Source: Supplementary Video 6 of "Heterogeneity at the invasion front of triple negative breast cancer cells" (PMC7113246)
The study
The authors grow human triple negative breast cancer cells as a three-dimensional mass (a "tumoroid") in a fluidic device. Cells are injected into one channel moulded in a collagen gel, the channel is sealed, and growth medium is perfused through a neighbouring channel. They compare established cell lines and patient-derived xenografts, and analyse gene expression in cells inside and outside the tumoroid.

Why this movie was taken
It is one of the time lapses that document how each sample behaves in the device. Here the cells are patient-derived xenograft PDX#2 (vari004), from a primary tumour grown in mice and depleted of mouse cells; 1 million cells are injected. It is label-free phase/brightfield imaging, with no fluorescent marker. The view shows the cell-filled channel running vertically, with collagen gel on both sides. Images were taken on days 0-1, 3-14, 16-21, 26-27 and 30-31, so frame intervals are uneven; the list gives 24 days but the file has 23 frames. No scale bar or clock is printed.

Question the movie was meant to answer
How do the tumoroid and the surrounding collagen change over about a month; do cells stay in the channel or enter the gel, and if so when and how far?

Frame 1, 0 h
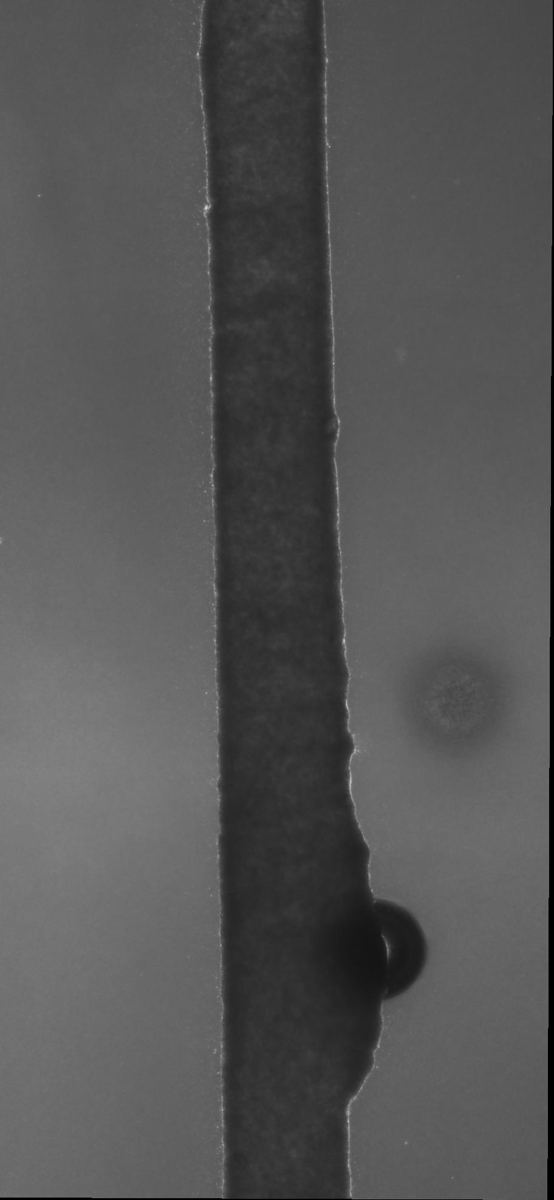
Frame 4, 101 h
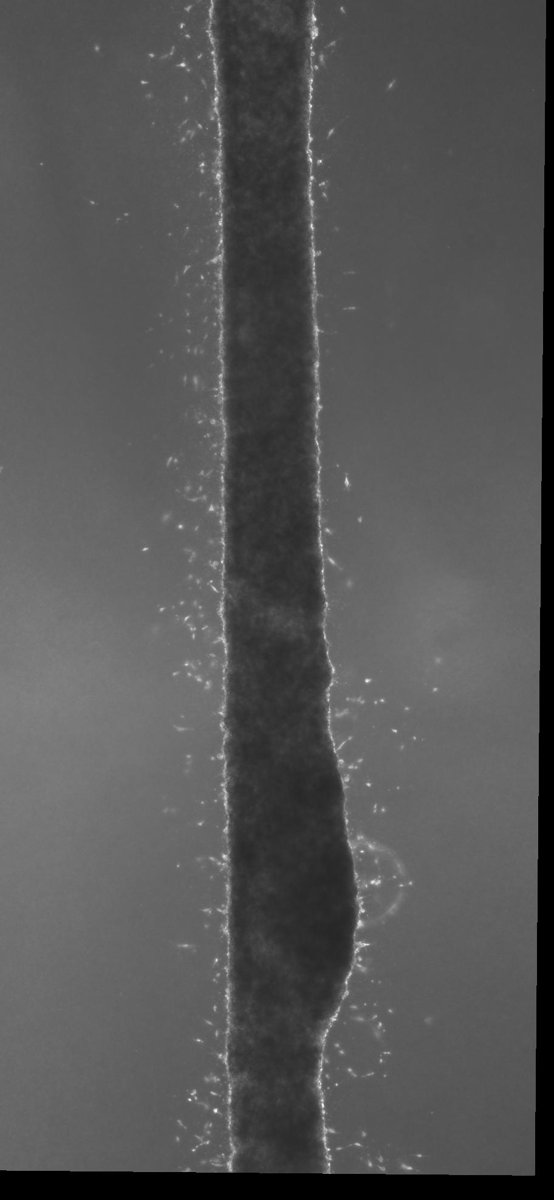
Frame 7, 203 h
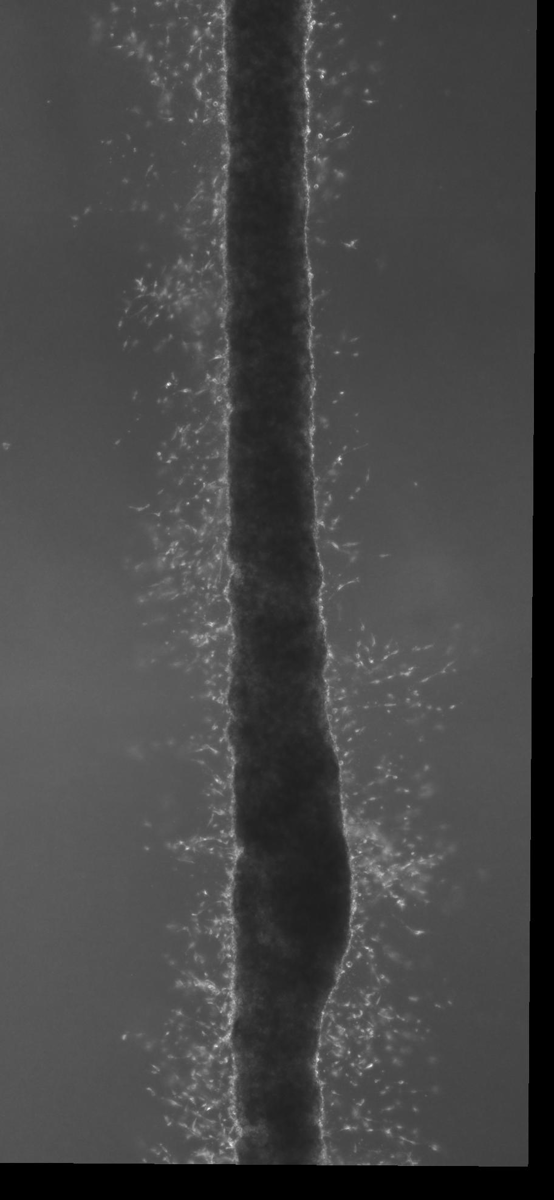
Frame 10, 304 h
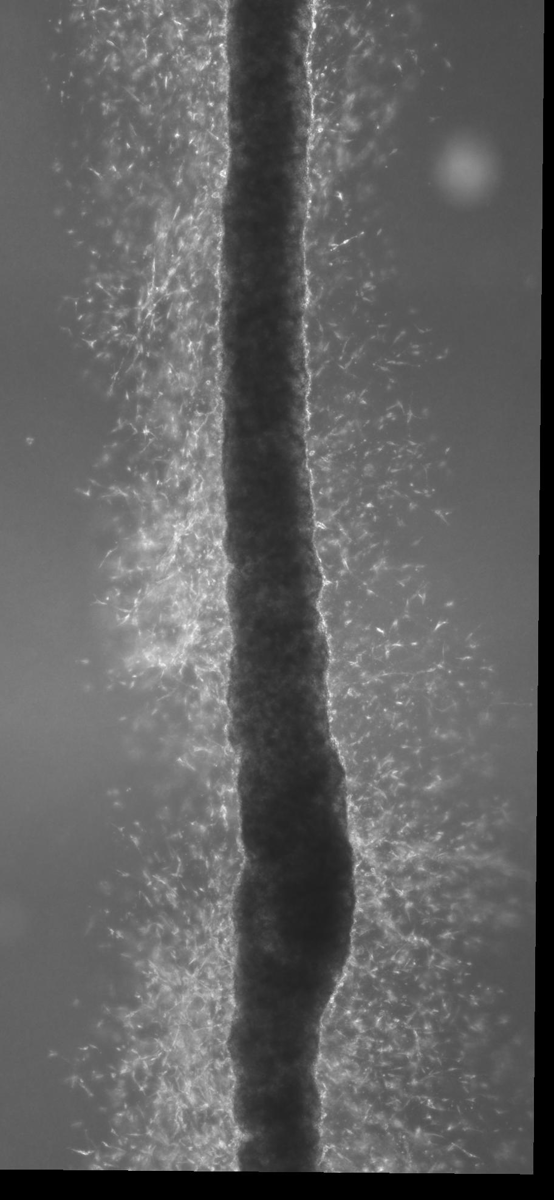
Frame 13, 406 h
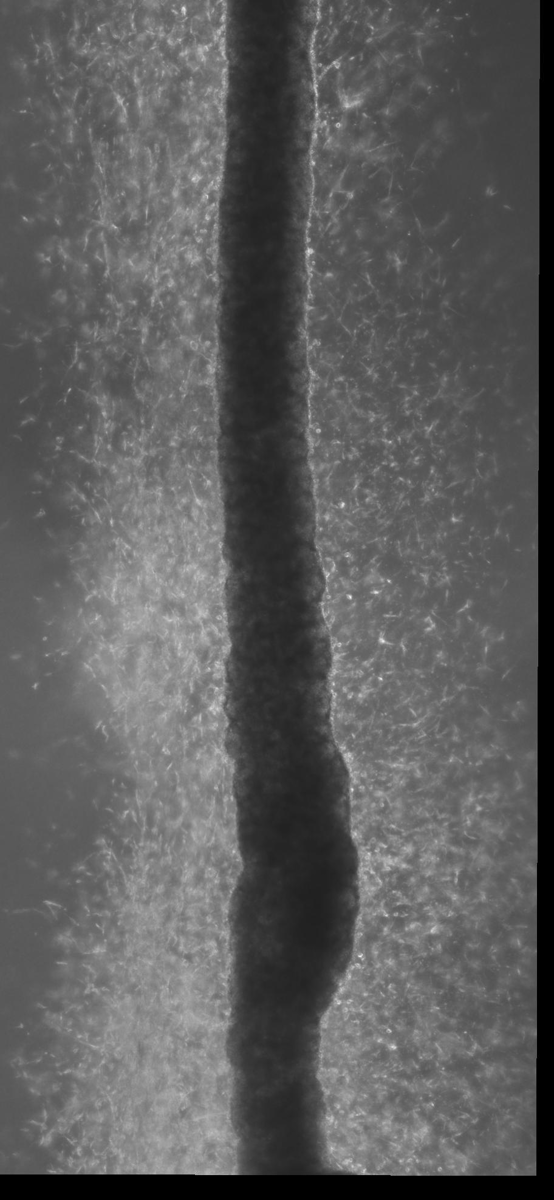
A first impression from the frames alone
The mass contracts, then re-expands past its starting width while it exports cells. Seen: the straight part narrows by roughly a third by 203-237 h with no gap at the wall. It recovers slightly by 304 h, widens clearly from 440-473 h, and ends wider than at loading, while length changes little. The reversal happens with a large invading population already outside. Known: dense carcinoma suspensions compact by adhesion and actomyosin tension, and collagen can yield or be degraded. Inference: early contractility dominates, then growth pressure overtakes it or invaders soften the surrounding gel enough to release confinement. The listed days suggest the late steps include gaps of several days, so the true rate may be steadier than the evenly spaced labels imply.

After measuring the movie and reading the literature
Tumour column shrinks, then swells past starting width
In one culture, a column of patient-derived breast cancer cells in collagen shrank to two thirds of its width in a week while the nearby gel moved in with it, then thickened over three weeks until it was wider than at the start, even as many cells left it.

A tumour mass injected into a collagen channel might keep the size of its mould or lose bulk as cells leave. This PDX#2 column does neither. Its straight part narrows from 116 to 77 px over the first seven listed days, then thickens to 138 px, 19% wider than at loading. Length is constant to about 8% and frame geometry shows no zoom. Wall blur rises during the first 10 px of regrowth and so may contribute there, but not during the following 50 px. The observation is confirmed for one column. The overshoot is clear in the straight part, small at the bulge and absent below it. Recovery starts at about day 8, and part of the jump at 440-473 h is an unlabelled two-day step.

The causes are untested: there are no inhibitors, depth, stiffness or proliferation time course, and no cell-free channel.

The early narrowing is physical. Collagen on the two sides approaches by 7 px while the column loses 13, and by 4 while it loses 6. Inward gel motion is seen in 3 of 3 movies tested, and early narrowing in 4 of the 5 other movies. BT549, which breaks into spheroids, keeps its channel width by eye. This pattern fits cohesion and contraction of a continuous mass.

The re-widening is best read as net growth (60%). Only 1 of 5 other movies repeats it: PDX#1 goes from 54 px back to 70-84 px with a plateau from day 11 to 22, and never regains its start. Overshoot is therefore 1 of 6 movies. PDX#1 re-widens even along lightly invaded stretches, against softening by invaders as a necessary step. There, late far-gel tracks keep moving inward in 10 of 11, while near-wall tracks move outward in 3 of 6. In PDX#2 the one reliable late interval shows the gel parting by 3 px, so persistent pull is not shown for it, and release remains open. If round, the column's area doubles in about 14 days; low Ki-67 is compatible with this but does not support it. Flattening and fluid swelling are not excluded.

The paper measures invasion distance only; its panels show early narrowing without comment and stop at day 14 for PDX#2. Compaction with inward gel pull, and drug-induced expansion with inward far gel, are published for spheroids over hours to days. No month-long narrow-then-overshoot course was found in four searches. This is a real, unreported time course made of known parts. Beads, depth-resolved imaging and EdU through the minimum would decide the cause.

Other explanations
A. Gel softened or degraded by invaders releases confinement: about 15% as main cause. For: widening occurs with a dense population outside, and in PDX#2 the one late interval with many good matches (frames 21-22, 43 and 39 patches) shows the two sides of the gel moving apart by 3 px while the column gains 7, which fits release as well as a push. Against: PDX#1 re-widens in lightly invaded stretches (56 to 70 px), where far gel does not spring back in 10 of 11 tracks. Stiffness untested.
B. Change of cross-section at constant volume: about 10%. For: single-plane imaging. The column's darkness shows no trend while widening (39-51 grey levels), which neither supports nor excludes it. Untested.
C. Swelling by necrosis or fluid: about 10%. For: dark specks near the walls late and low Ki-67. Untested.
D. Silhouette artefact (wall cells merging with the dark band, defocus): about 5% as main cause. For: blur rises during days 8-14. Against: blur then stays level or falls while width gains 50 px, and the outline keeps its bulge and notch.
E. Zoom or registration: under 2%.
F. Cell loss by export or death instead of compaction in week one: contributor. 24 of the 39 px are lost by frame 3, when few cells are outside by eye; death or fluid loss in that period is untested.

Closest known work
Nearest: PMC11069407 (opened, passages): glioblastoma spheroids in collagen contract or, when surface tension is lowered by drug, expand, and the far gel moves inward in both cases. Left as new: a spontaneous reversal over a month in an invading patient-derived column, with overshoot in one case.
PMC13768457 (opened, passages): MDA-MB-231 spheroids; peripheral aggregates compact before invasion in 9 of 9 with such aggregates, matrix pulled inward over more than 500 um, 92 h imaging. No month-long regrowth in the passages read.
PMC5589910 (opened, keyword passages): parent device paper, prostate lines, 500 um column; the passages returned do not describe narrowing or re-widening.
PMC4896628 and PMC10350096 (title and abstract only): spheroid tensile forces; compression and invasion.
Four searches of open papers found no full narrow-then-overshoot course; this is a limited search.

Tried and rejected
Zoom or registration as cause (rejected). Defocus as main cause (rejected after day 14, open for days 8-14). Sudden acceleration at 440-473 h (partly the day 14-16 gap; a speed-up remains). Cumulative gel tracking in the main movie after about frame 7: large scatter and few matches (for example +19 px at frames 9-10 and -22 px at 15-16), not used. Gel match for frames 1-2 failed in the main movie (0 patches), so the first 10 px of narrowing have no gel test. In tracking single patches of the main movie most left patches near the far edge did not move and several tracks ended early; the inward motion there rests on the relative left-right shift, because the frames are registered to an unknown reference. SUM149, MDA-MB-231 and HCC1937 widths were not traced automatically. BT549 keeps its channel width by eye, which argues against passive gel shrinkage but is not a cell-free control. Rising opacity as evidence of compaction was dropped: darkness relative to the gel changes little in week one.

